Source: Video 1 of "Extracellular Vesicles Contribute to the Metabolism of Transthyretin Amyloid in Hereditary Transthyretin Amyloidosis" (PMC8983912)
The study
The authors purify small extracellular vesicles (EVs) from human serum and cell lines and test whether they interact with transthyretin (TTR), a blood protein that forms amyloid in hereditary transthyretin amyloidosis, using wild-type TTR and the V30M variant.

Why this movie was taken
It is probably part of the high-speed atomic force microscopy of serum EVs from healthy donors, placed on mica and scanned in liquid in tapping mode. There is no fluorescent marker: the image is a height map, presumably with brighter orange meaning higher. The file has no descriptive caption or labels, so the condition is unsure: PBS alone is most likely, but acidic buffer (pH 4.0), with or without purified V30M-TTR (0.07 or 0.25 mg/ml), or several conditions joined together, cannot be excluded. Single panel, 80 by 80 pixels. The paper gives 250 ms per frame and a 100 by 100 nm scan area for its AFM movies; no clock or scale bar is visible in the two frames seen.

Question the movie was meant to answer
What do the particles on the surface look like, and do their height, shape or position change over time?

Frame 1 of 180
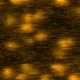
Small extracellular vesicles are lipid-bilayer sacs, typically about 30–150 nm across, that cells release into blood; their membrane proteins and adsorbed serum proteins can bind other molecules. Transthyretin circulates as a roughly 55 kDa homotetramer carrying thyroxine and retinol-binding protein. From other work, the V30M substitution destabilises the tetramer, and acid promotes its dissociation into monomers that can misfold and aggregate. The experiment asks whether vesicle surfaces take part in this, by following the height, shape and position of individual particles on mica.

At the start, roughly fifteen or more separate, rounded particles sit scattered on the mica, with bare surface between them. They differ in height, and several lie in touching pairs or small groups, but no fibril or continuous membrane patch is visible. If the field really is 100 nm wide, each particle spans only about 10–17 nm, even with tip broadening. That is small for intact vesicles and would better suit protein assemblies such as TTR, lipoproteins or other non-vesicular serum particles; a larger scan would make small vesicles plausible. Height alone cannot identify them. Ragged edges along the scan lines may reflect loosely held particles or scan noise, so a single frame cannot establish mobility.

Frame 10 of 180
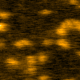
The particles are holding their places on the mica, which suggests firm adsorption rather than diffusion. For the first several frames, about a second and a half at the stated rate, each stays almost where it was while its outline and apparent height flicker. Then the whole population shifts together: the three-particle cluster, its neighbour to one side and the pair from the former upper edge keep their spacing. A common displacement means the scanned area moved or drifted, not that the particles migrated. This weakens the earlier suggestion that ragged edges reflect loose attachment; scan noise or local wobble fits better.

The shift brings in a curved, continuous ridge, already formed when it appears, so its assembly was not seen. It is about as wide as a single particle and several times longer. It could be a chain of adsorbed particles, a curved protein assembly or part of a flattened vesicle's rim; height alone cannot show that it is TTR amyloid.

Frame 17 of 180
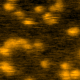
The particles remain anchored to the mica as the scan window crosses the surface, first along one axis and then the other. The curved ridge, its adjoining particle and the bright particle beneath its lower foot travel together, so again there is no sign of individual migration. Their spacing looked compressed in the previous frame but recovers in the next and then holds, as expected if drift distorted that scan.

The ridge now comes fully into view and keeps its arch for nearly two seconds at the stated rate. It spans roughly 35–40 nm if the field is 100 nm, looks lumpy, and ends beside a separate, lower particle without closing into a ring. That favours a chain of adsorbed particles or a short, curved protein assembly over a vesicle's rim, though its composition remains unknown. The fainter particle above it dims and returns, so that is height flicker, not desorption. The newly visible clusters were brought in by the moving window; their assembly was not seen.

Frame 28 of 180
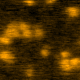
The particles stay anchored to the mica, and none visibly detaches, merges or migrates. The isolated central particle, the three-particle cluster and the pair of particles below the ridge's left foot keep their relative places while the scan window moves across them in two steps. The faint particle now near the lower edge was already partly in view, so it has not newly adsorbed.

The curved assembly appears thicker in the latest scan, with a small low spot between two lobes. Growth is not the best explanation: the spacing above it, up to the isolated particle on the far side, has lengthened too, while the lower particles keep theirs. Drift during the scan would stretch the image this way. Its lobes were also intermittently distinguishable in earlier scans, which modestly supports a chain or cluster of touching particles over a smooth fibril. A real loosening at the low spot remains possible, but it would have to persist once the scan steadies. Nothing here identifies TTR or vesicle membrane.

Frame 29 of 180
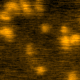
The particles are still held firmly on the mica while the scan window jumps across them by roughly a third of its width. The isolated particle, the three-particle cluster, the fainter particle below and the two beneath the curved assembly's left foot all move by nearly the same amount and keep their neighbours. Such a shared displacement is not diffusion, and the two particles now near the lower edge lay outside the previous view, so they are not new adsorption.

The curved assembly is now cut off by the upper edge, hiding its crown. Its two lower lobes and the separate particle beside them are still recognisable, with a lower gap between the lobes. This fits touching particles or the two legs of an arch, but cannot test whether the assembly loosened or thickened. Small differences in spacing and elongation are uneven between particles, so they probably reflect drift during the scan and height noise rather than deformation.

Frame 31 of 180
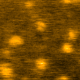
The particles remain fixed to the mica as the scan window moves on in two more large steps along the same axis, so there is still no sign of diffusion, fusion or detachment. The elongated particle, the one beyond it and those near the edge can be followed through both steps, keeping their sideways positions. The curved assembly has left the view and only the margin of the three-particle cluster remains, so the possible loosening cannot be tested here.

The newly exposed mica carries separate, rounded particles with no curved assembly, suggesting that the arch is a local grouping rather than typical of the surface. The broadest, about 18 nm across if the field is 100 nm, looks flatter in the latest scan, but spacings nearby shortened along that axis too, so scan distortion explains this better than collapse. Another particle shows two lobes, perhaps touching subunits, but only in this scan. Bare mica also appears higher, pointing to a height-offset change rather than deposited protein.

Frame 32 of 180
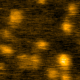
The particles stay fixed to the mica while the scan window takes another large step along the same axis. The broad particle, the pair on the opposite side and the central lower particle all shift the same way and keep their neighbours. Their spacings along that axis lengthen again and the broad particle regains a rounder outline, which supports scan distortion rather than collapse in the previous scan. The bare mica also reads lower again, as expected if the earlier rise was a height offset. The two-lobed particle is now cut off by the edge, so its possible subunits cannot be checked.

The tallest particle was only partly in view before, so its height is not new growth. Beside it lies a low, diffuse patch, roughly 25 nm across if the field is 100 nm, with two raised spots. It could be a group of low particles, spread protein or perhaps flattened membrane; one scan cannot distinguish these.

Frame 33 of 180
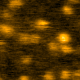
The particles remain anchored to the mica, and their apparent crowding around the tallest one is not aggregation. The scan window takes another large step along the same axis, and the particles displaced most are those farther along it. Spacings therefore shorten across the field, from the central particle to its far neighbours as well as within the trio, while sideways positions barely change. Uneven drift would do this, either by having stretched the previous scan or by compressing this one, whereas real clustering should draw particles together from several directions.

The low, diffuse patch persists at about the same width, so it is probably a real adsorbed structure. It looks thinner along the axis of movement, and one raised spot stays recognisable while the other blends in, leaving low particles, spread protein and flattened membrane all possible. The tallest particle again stands above the rest, supporting a real height difference, though not its identity. The separate particles near the newly exposed edge entered with the window, so they are not evidence of fresh adsorption.

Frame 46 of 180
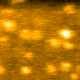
The particles mostly stay bound to the mica, but one has probably been lost and another has shifted: the first candidates for a real change of state. The window is nearly steady for about three seconds at the stated rate. The particle diagonally above the tallest one is present through frame 44; by frame 45 only a faint rise remains, and the site is still nearly bare in the latest scan while its neighbours keep their places. The drop takes one scan, about a quarter of a second, with no gradual fading first. Probably it desorbed or the tip displaced it; flattening into a low remnant is also possible. No particle appears beside its old site, arguing against a short hop.

In the same two scans the particle nearest the upper edge on that side shrinks to a sliver, then reappears about 4 nm closer to the tallest particle, if the field is 100 nm. Other spacings hold, so this is probably an individual slide or tilt, perhaps under the tip, though the first lines of a scan are the least certain.

The mica also reads much higher in the latest scan, so the general brightening, including the tallest particle's, is an offset, not growth. The loss came one scan before that offset, so the offset cannot have hidden the particle or caused its loss; an early tip disturbance behind both remains a guess.

The diffuse patch persists with two broad lobes, favouring adjoining low structures. The trio also keeps its close spacing, so the scan before frame 33 was probably stretched, rather than frame 33 compressed.

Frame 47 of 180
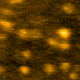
The particle lost from above the tallest one has not returned, so its removal from the mica now has three scans behind it. Its former site shows only a faint, streaky rise, while the surrounding particles remain. Desorption or displacement by the tip is still likelier than a brief dip in height, but the low remnant leaves partial loss or flattening open. The few streaked lines beside the site could be a loosely held fragment brushed by the tip, but scan noise is equally plausible.

The particle near the upper edge keeps its new, closer spacing to the tallest one, so its shift of about 4 nm was not confined to the offset scan.

The mica reads low again and the tallest particle dims with it, confirming that its earlier brightening was an offset rather than growth. The other particles shift slightly in one direction, as drift would produce.

Within the trio, the two lower particles look joined by a low bridge, but their spacing is nearly unchanged and a fainter link was already present, so this is not fusion. In the diffuse patch, one lobe stays distinct while the other is fainter, within the usual flicker.

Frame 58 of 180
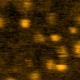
The adsorbed layer now exchanges particles in both directions: one probably binds to the mica and two more leave it. Below the bright particle at the side edge, mica that had stayed bare for more than four seconds carries a rounded particle from frame 51 onward. It appears at full height within one scan, about a quarter of a second, keeps its place among its neighbours in every scan through frame 57, and the window had not moved to expose it. Adsorption from the liquid, or redeposition of a particle freed elsewhere, perhaps carried by the tip, would both fit.

Within the trio, the lower particle nearest the tallest one first appears joined to its partner, then fades and breaks into streaks. By frame 54 it is only a thin sliver, and by frame 55 it is gone, within about two seconds at the stated rate. Its partner stays put without clear enlargement, which argues against fusion. A particle in the lower row narrows and is then abruptly absent from frame 52 on.

Gradual weakening and streaking fit a particle wobbling or being pushed by the tip before desorbing, though disassembly is possible. Nothing ties either binding or loss to TTR or acid.

The diffuse patch persists until the window moves on in three growing steps, together about two-thirds of the field, removing it and the trio from view. Another lower-row particle dims during these steps, perhaps a partial loss, and a newly exposed striped particle may be loosely held.

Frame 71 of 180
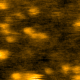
Two prominent particles have probably left the mica in a single scan. Between frames 58 and 59 the brighter member of the touching pair and a separate bright particle above it both vanish, while six neighbours reappear in the same arrangement after the window step. Their expected sites are bare, and the touching pair's site stays empty in the steady scans that follow. Neither streaked beforehand, so desorption or displacement by the tip can be abrupt.

The remaining particles then hold still for about a second, and the window moves on in several steps of up to about a third of the field. The two particles that looked stretched and striped midway through are compact afterwards with their spacing intact, so they neither spread nor broke up.

The mica carries another elongated assembly, and it was uncovered rather than built during the movie. Roughly 30 nm long if the field is 100 nm, it has a rounded head and a lobed tail. The separate particles seen near that position earlier had already left the view, so they did not merge into it. Its tail narrows in the latest scans, but spacings shorten along that axis, so compaction is unproven. Adjoining particles or a short oligomer both fit; TTR is unproven. It tempers my frame 31 suggestion that such groupings are local to the arch.

The very tall, streaked object entering at the lower edge may be loosely held.

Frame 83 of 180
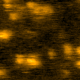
The tall object beside the lower-edge particle has probably settled or lost a loose part without leaving the mica. For more than two seconds at the stated rate it flares and streaks along the scan lines while its neighbour stays put, as expected for material wobbling or being pushed by the tip. From frame 81 it is lower and compact, with no long streaks even after the window shifts to show its whole lower flank. This supports loose attachment, though a change at the tip remains possible.

A brief disturbance smears much of the field in frame 81, but the particles reappear afterwards, so they did not dissolve or desorb.

The head-and-tail assembly changes shape while the window is nearly steady. Its tail slopes away from the head through about frame 75; from frame 77 the outer part lies about 2–3 nm nearer the head's level, if the field is 100 nm, and it stays there through frame 82. Neighbouring spacings change much less, so scan stretch does not easily explain it. A flexibly held outer particle swinging or being nudged by the tip would fit, but so would a lasting change in the relative heights of its lobes. In the latest scan the tail also looks broader, but spacings have stretched by roughly a fifth, so drift explains much of that and new binding is not shown.

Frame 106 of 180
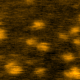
The particles are again holding to the mica while the scan window travels across them, and no loss, fusion or new binding stands out over these nearly six seconds at the stated rate. The tall object brightens again and shows a short streak in the first two scans before leaving the view, so part of it had probably not settled fully. Large steps first follow one axis, with two slow-drift pauses of nearly two seconds each, and the latest steps are sideways. The touching pair near the middle survives this with its spacing almost unchanged. Its neighbours shift less the lower they lie, as expected if the window kept moving during the scan, so their new arrangement is not migration.

Around frame 95, several particles look rounder and broader, but spacings between them lengthen too, and one that can be followed is flatter afterwards. This fits scan stretch better than swelling.

The head-and-tail assembly left the view early, so the later course of its tail cannot be followed. Other broad, lobed groupings enter already formed, including two near the lower edge, supporting preassembled or co-adsorbed clusters as a recurring feature. Height still cannot distinguish TTR assemblies from other serum particles or small vesicles.

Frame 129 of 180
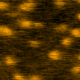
Most particles stay bound to the mica, but parts of some look loosely attached. Over about two and a half seconds at the stated rate, the tallest angular particle keeps its body in place while its side lobe brightens and then splits into two streaks at frame 117. In the next two scans the lobe is whole again at the same place, and only then does the window carry it out of view. It therefore did not visibly detach; a flexible or weakly held subunit wobbling under the tip would do this.

A low, granular patch about 27 nm across, if the field is 100 nm, keeps its place but changes from lobed to arch-like. That resembles the earlier diffuse patch and fits adjoining low particles better than smooth membrane, though height flicker limits this.

After several window steps, one bright particle and its smaller companion stay adjoined without fusing. A small particle above them fades to a faint smear, perhaps partial loss, while a low structure on their other side becomes clearer. Neighbours shorten their spacing through drift, so neither change proves desorption or growth. Nothing here identifies TTR.

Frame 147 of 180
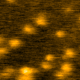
The particles again stay bound to the mica while the scan window travels in large steps, and I can find no clear desorption, fusion or new binding over these four and a half seconds at the stated rate. Early on, the bright particle and its small companion keep their separation; the companion dims as the bright one broadens, but spacings below them lengthen, so scan stretch and height flicker explain this better than material passing between them. They then leave the view, so the possible partial loss I noted nearby cannot be tested.

A trio enters already grouped and stays distinct, drawing closer only along the axis in which its neighbours also do. After another jump, the last shift is sideways: the upper pair, the two small touching particles and the lower-edge pair move together by about a quarter of the field.

The tallest particle stays prominent across this shift without a matching rise in the mica, supporting a real height difference. An adjoining particle, perhaps a separate one, now shows beneath it. Taller serum assembly, small vesicle or stacked particles all remain possible.

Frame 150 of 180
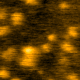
The particles mostly stay bound to the mica, but one near the lower of the two side particles may be coming loose. At frame 147 it almost touches that neighbour; it then dims scan by scan, and by the latest one only a faint, broad rise remains, farther away. The neighbour keeps its spacing to the particle above, so local scan stretch does not easily explain the separation. Sliding under the tip with partial loss is plausible, as is a flickering, poorly resolved edge.

The small touching pair also opens slightly, but its lower member keeps changing shape, so this is weaker evidence.

The last step of the window brings the tallest particle's companion fully into view: a lower, broad lobe joined to it by a bridge, about 25 nm long together if the field is 100 nm. Its base was already visible, so this is exposure, not growth. Adjoining particles or one uneven assembly would both fit; TTR and vesicle membrane remain unproven. Upper spacings lengthen through drift, so the rounder particle there has not swollen.

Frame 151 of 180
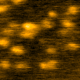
The particles remain bound to the mica while the scan window takes another large step along the same axis. The tallest particle, its companion, the small upper pair and the side particles can all be followed. They shift more the lower they lie, so spacings shorten along that axis: the tallest particle and its companion draw closer by about a third without real compaction or fusion.

The faint rise near the lower side particle stays low, so its loss of height persists for another scan and partial loss remains possible. Its gap to the neighbour shortens too, by an amount close to the nearby compression, which weakens my suggestion that it slid away.

Beside the tallest particle, the low, broad patch now shows two thin, streaky rises. This suggests adjoining low particles or loosely held material, but one distorted scan cannot show breakup. The two-lobed grouping below, roughly 22 nm long if the field is 100 nm, entered already formed.

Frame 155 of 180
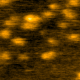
The particles stay bound to the mica. After a small shared shift of the scan window they hold nearly still for about the last half second at the stated rate, with no clear loss, fusion or new binding.

This steadiness settles some doubts. The faint rise near the lower side particle almost vanishes in mid-interval, then returns at the same place as a compact, taller particle, so I withdraw my suggestion of lasting partial loss; a low or wobbling particle whose height flickers fits better. The tallest particle and its companion keep the shorter spacing seen in frame 151, so frame 150 was probably stretched, rather than frame 151 compressed.

The low patch beside them repeatedly resolves into two rises, favouring two adjoining low particles over spread membrane, although their heights still fluctuate. The lower two-lobed grouping looks more compact and its lobes blend, but this is close to flicker and does not establish fusion. The bright particle at the lower corner entered with the window shift.

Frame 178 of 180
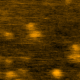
Several more particles have probably lost their hold on the mica. The lower of the two low rises beside the tallest particle keeps a steady height through frame 157, then falls to background in a single scan at frame 158 and does not return in the next ones, while the upper rise and the tallest particle stay. This shows that the two rises were separate low particles rather than one patch of membrane. At about the same moment the particle at the side edge, level with the middle row, thins to a streak and is absent in frame 159; the window then moves off it, so only one scan supports that loss.

Near the end, an isolated particle across from the small touching pair is clear through frame 177 and its site is bare in the latest scan. The view has barely shifted, and the pair and the particle on its far side, scanned at the same level, remain, so neither drift nor a height offset explains it. Desorption or displacement by the tip is likeliest, and no particle has clearly appeared nearby.

Lower down, one particle has dropped to less than half its former height since frame 176 and stays a broad smear, perhaps a partial loss; another, already faint, only flickers. The touching pair stays adjoined without fusing.

In between, the window left the tallest assembly, then doubled back, and a two-particle group at the edge is probably one last seen there about five seconds earlier, with similar spacing. None of this identifies TTR or vesicle membrane.

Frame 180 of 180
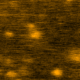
The particles mostly remain bound to the mica in these last two scans, but the group at the side edge may be losing a member. Its upper lobe is distinct at frame 178 and looks broader at 179 while the lower part streaks; by the final scan only a low shoulder remains there. Nearby particles keep their heights and positions, so a general offset does not explain this. Wobbling followed by desorption or displacement by the tip is plausible, but the group is cut off by the edge and the movie ends before permanence can be tested.

The isolated particle lost by frame 178 has not returned after two further scans, strengthening that loss. The low smear beneath it in the lower row stays at about half its former height or less, so partial loss there is also possible, while the other faint particle still flickers at its site. The touching pair keeps its spacing; its low bridge is not evidence of fusion.

Overall, the movie shows stable adsorption for most particles, with occasional probable losses and one probable new arrival. No fibril growth was seen, and height alone leaves TTR and vesicle membrane unidentified.

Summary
Serum particles adsorbed on mica appear as separate rounded bodies and small lobed groups. Serum extracellular vesicles are membrane sacs, and soluble proteins such as TTR can adsorb to them or to the mica. Here nothing distinguishes these by label. At the stated 250 ms per frame, the movie lasts about 45 s.

Most particles stayed bound while in view. Their large shared displacements, from about 2 s onward, come from the scan window moving. A few probably lost their hold: one by about 11 s (frame 45), two at about 13–13.5 s (frames 52 and 55), two together at about 14.5 s (frame 59), one or two at about 39 s (frames 158–159) and one at about 44 s (frame 178, still absent at 180). One probably bound at about 12.5 s (frame 51), on mica that had been bare, and stayed. Some losses followed streaking, but others were complete within one scan.

A curved assembly (about 2–7 s) and a head-and-tail assembly (about 17–20 s) entered already formed. No fusion or fibril growth was established. Particle counts cannot be compared over time because different areas were scanned.

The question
The movie answers this partly. The particles are rounded or lobed, single or grouped, and uneven in height (frames 1, 31, 147). If the field is 100 nm wide, most span about 10–18 nm, small for intact vesicles; in other work, non-membrane plasma particles called exomeres measured about 16 nm in liquid AFM, against about 70 nm for vesicles (PMC7822188). Position is the clearest result: neighbours keep their arrangement through window shifts (frames 10, 17, 155), so they are largely immobile; one particle probably slid about 4 nm (frames 45–46). Height and outline flicker, several particles disappear (frames 45, 52–59, 158, 178) and one appears (frame 51). Most apparent shape changes are scan stretching or compression, because spacings change too (frames 31–33, 150–151); the exception is the tail of the head-and-tail assembly, whose outer end shifted by 2–3 nm and stayed (frames 75–82). The movie does not identify vesicles or TTR, or reveal the condition; without a control it cannot show a TTR effect.

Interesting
1. Attachment differs between particles: some vanish, gradually or in one scan, while neighbours stay, and five losses fall within about four seconds (frames 45–59), around a brief height offset (frame 46). This could reflect different surface chemistry, or tip force. I am fairly confident of most losses, but not their cause. Vary the tapping force and scan rate, and rescan a wider area.

2. One particle arrives on bare mica at full height within a scan and stays (frame 51). It could have come from solution, or been a particle freed nearby and redeposited. I am confident that it appeared, but not of its source. Test by rinsing away unbound material and by imaging at different particle concentrations.

3. Curved and lobed assemblies recur (frames 17, 71, 106). They could be preformed oligomers, serum protein complexes or particles that adsorbed together. I am fairly confident of the grouping, but composition is unknown. Test dilution, purified TTR, TTR-depleted samples and anti-TTR immunogold.

4. Parts of groups seem to move separately: a low patch of two rises loses only one (frame 158), a side lobe splits into streaks and re-forms (frames 117–119), and granular patches change between lobed and arch-like forms (frames 109–119). Adjoining low particles or flexible subunits could do this; flattened membrane is less favoured. I am confident of the single lost rise, less so of the rest because height flicker is similar. Test with detergent or protease, a calibrated height scale and a drift-corrected, stationary scan.

